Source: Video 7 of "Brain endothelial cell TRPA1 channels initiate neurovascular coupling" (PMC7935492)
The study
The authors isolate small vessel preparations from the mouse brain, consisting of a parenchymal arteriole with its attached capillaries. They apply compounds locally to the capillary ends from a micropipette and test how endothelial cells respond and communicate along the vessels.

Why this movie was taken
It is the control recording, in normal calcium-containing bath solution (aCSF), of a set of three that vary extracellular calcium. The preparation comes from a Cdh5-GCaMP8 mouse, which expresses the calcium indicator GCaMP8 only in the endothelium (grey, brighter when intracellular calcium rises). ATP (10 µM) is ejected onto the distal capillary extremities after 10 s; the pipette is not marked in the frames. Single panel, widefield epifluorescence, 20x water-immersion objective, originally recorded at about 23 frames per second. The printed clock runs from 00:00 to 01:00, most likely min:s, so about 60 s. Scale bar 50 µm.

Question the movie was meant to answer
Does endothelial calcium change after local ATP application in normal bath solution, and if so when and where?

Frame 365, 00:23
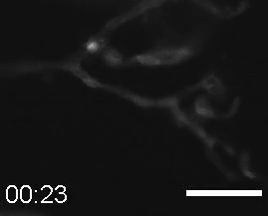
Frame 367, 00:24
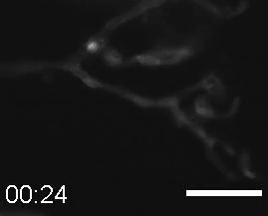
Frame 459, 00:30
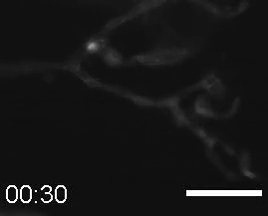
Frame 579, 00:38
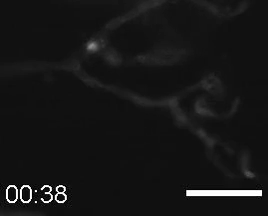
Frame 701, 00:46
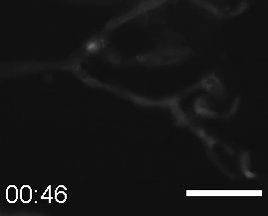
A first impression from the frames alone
The first responder shows a second, slow rise about 10 to 30 s after ATP delivery ended. The tip lights within about half a second of ATP, fades up to about 22 s, then brightens again to nearly its first level through about 34 to 50 s. It is the only site still raised at 60 s. The stem, lower branch and upper branch are at rest during this time, so neither a general focus change nor a network-wide event accounts for it. A late rise at the presumed target without fresh agonist is not explained by a simple on/off ATP response. Candidates (inference) are store-operated entry after depletion, slow pipette leak close to the tip, ATP released by the damaged or cut end, conversion of ATP to ADP acting on P2Y receptors, or local movement of the thin capillary into focus.

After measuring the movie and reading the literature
A capillary tip brightens twice after one ATP puff
After one brief puff of ATP, the capillary tip that responded first dimmed and then slowly brightened again, which is very probably a real calcium change, but it was seen in one tip in one recording, did not repeat at that tip, and its cause was not tested.

What speaks against a strong claim comes first. The event was seen in one capillary tip in one recording; the same tip answered ATP once only when recorded again after calcium was restored (Video 9), though displaced and dimmer there. Whether ATP was still present at the tip cannot be tested from these movies.

The first reader nevertheless described the pixels correctly. The tip lights about half a second after ATP, falls to 57% of its peak by 21.6 s, climbs back to 89% at 42.5 s and is the only measured site still raised at one minute. I tested focus directly. In widefield imaging, blur spreads light but keeps its sum. Here the summed light rose 1.31 to 1.40 times in every box size tried, whereas blurring the image enough to reproduce the dimming left the sum unchanged. The tip kept its shape and did not shift sideways during the rise, and capillary tips were pinned in this preparation. One width measure was broader at the trough, so movement keeps about 8%. With 0 calcium the same site did not respond at all. Six neighbouring regions stayed near or below baseline during the second peak, so no second wave was launched there.

The context was overstated. The upper bright cell was still raised and fluctuating while the tip re-brightened. Late plateaus also occur in first responders elsewhere: AITC in Video 3, weakly ATP in Video 5, and in the paper's Fig. 5B and 5F. But a slow rebound of at least 20% of the first peak occurred at only 1 of 23 sites. An upper-right capillary end in Video 9 also rose slowly, but it was creeping up before ATP, so I do not count it. The paper's plot of this experiment, Fig. 5I, shows shoulders but no second peak, and its regions are not drawn for this preparation.

The best reading is a real late calcium rise in one tip, about 85%. Its driver is open: leftover or leaking ATP, entry or ATP release at a pinned end, or a slow rebound of that cell. The reader's store-operated entry is less likely because ATP evoked nothing without external calcium. ATP responses with a peak then a plateau are well known in endothelium, nearest in rat aorta (PMC6982087); injured endothelium shows prolonged entry (PMC3851245). What remains is a delayed, confined second peak at one brain capillary tip: worth a pipette-withdrawal or apyrase control, no more.

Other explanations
Shares are judgement, not measurement.
1. Lingering agonist or pipette leak beside the tip, 25%. For: first to respond, so probably close to the pipette. Against: falls again after 50 s; no second phase at the same tip in Video 9. Pipette position not shown.
2. Local ATP release or entry at a damaged/pinned end, 25%. For: tips were pinned; injured endothelium shows prolonged entry (PMC3851245). Against: quiet before ATP; absent in Video 9; no release measured.
3. Intrinsic post-agonist oscillation or slow rebound, 25%. For: the upper cell in the same movie re-rises by 12.9 counts (16% of its peak) at 31.7 s. Against: that cell's transients are faster; slow large rebound at 1 of 23 sites.
4. Store-operated entry or P2Y/ADP, 10%. For: usual ATP plateau in other endothelium. Against: no ATP response in 0 calcium; usual form is a plateau without a trough.
5. Local movement or focus, 8%. For: no second label; tip shifted about 0.65 px during ejection; second-moment width of the rod in a wide window was larger at the trough (4.27) than at the second peak (3.37); rod/tip ratio changes after 53 s. Against: half-height width constant, integrated light not conserved, neighbours still, tips pinned.
6. Compression, scaling or drift, under 2%: background changed by at most about 0.2 counts. The rest is unassigned.

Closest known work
Nearest: PMC6982087 (opened, passages): native rat aortic endothelium answers ATP with a peak then a plateau. Same: agonist, native endothelium, late phase. Differs: large artery, ATP kept on, store release first, plateau without a trough.
PMC7935492 (source, opened): shoulders/plateaus in first-responder ROIs, no trough with recovery to 89%.
PMC6627696 (opened, passages): tumour-derived endothelium, ATP peak then plateau needing external calcium; cultured cells.
PMC3851245 (opened, passages): injured rat aortic endothelium, peak then prolonged calcium entry at the lesion; different trigger and vessel.
Found but not opened: PMC6166475, PMC7877454, PMC13738708.
Left as new: only the shape and place, a delayed, confined second peak at one brain capillary tip after a 7 s pulse.

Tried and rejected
Jet or ejected solution as cause of the first brightening (no response in Video 8). Focus. Whole-field shift. Background drift.
Measurements against my reading: no repeat at the same tip in Video 9, although that tip is displaced, dimmer and noisier. The upper-right capillary end in Video 9, which I first treated as a similar late rise, was already creeping up before ATP (36.2 at 3 s to 38.1 at 9 s) and is a continuous slow rise, not a rebound, so it is dropped as support. Video 5's rebound is only 1.6 counts (9.9 to 11.5), with largest re-rise 2.5 counts, 3% of peak, weak support. The 'ordinary' label is weakened because a slow large rebound occurs at 1 of 23 sites. My earlier comparison that the upper cell re-rises by more than the tip is true in counts (12.9 v 7.4) but not as a share of first peak (16% v 30%). Second-moment rod width differs at the trough (4.27 v 3.37). The neighbouring branch's fine sharpness and x position relaxed between 18 and 24 s, overlapping the trough though not the later rise. Video 3 pre-stimulus noise reaches 28 counts near the arteriole, so re-rises there were not counted.

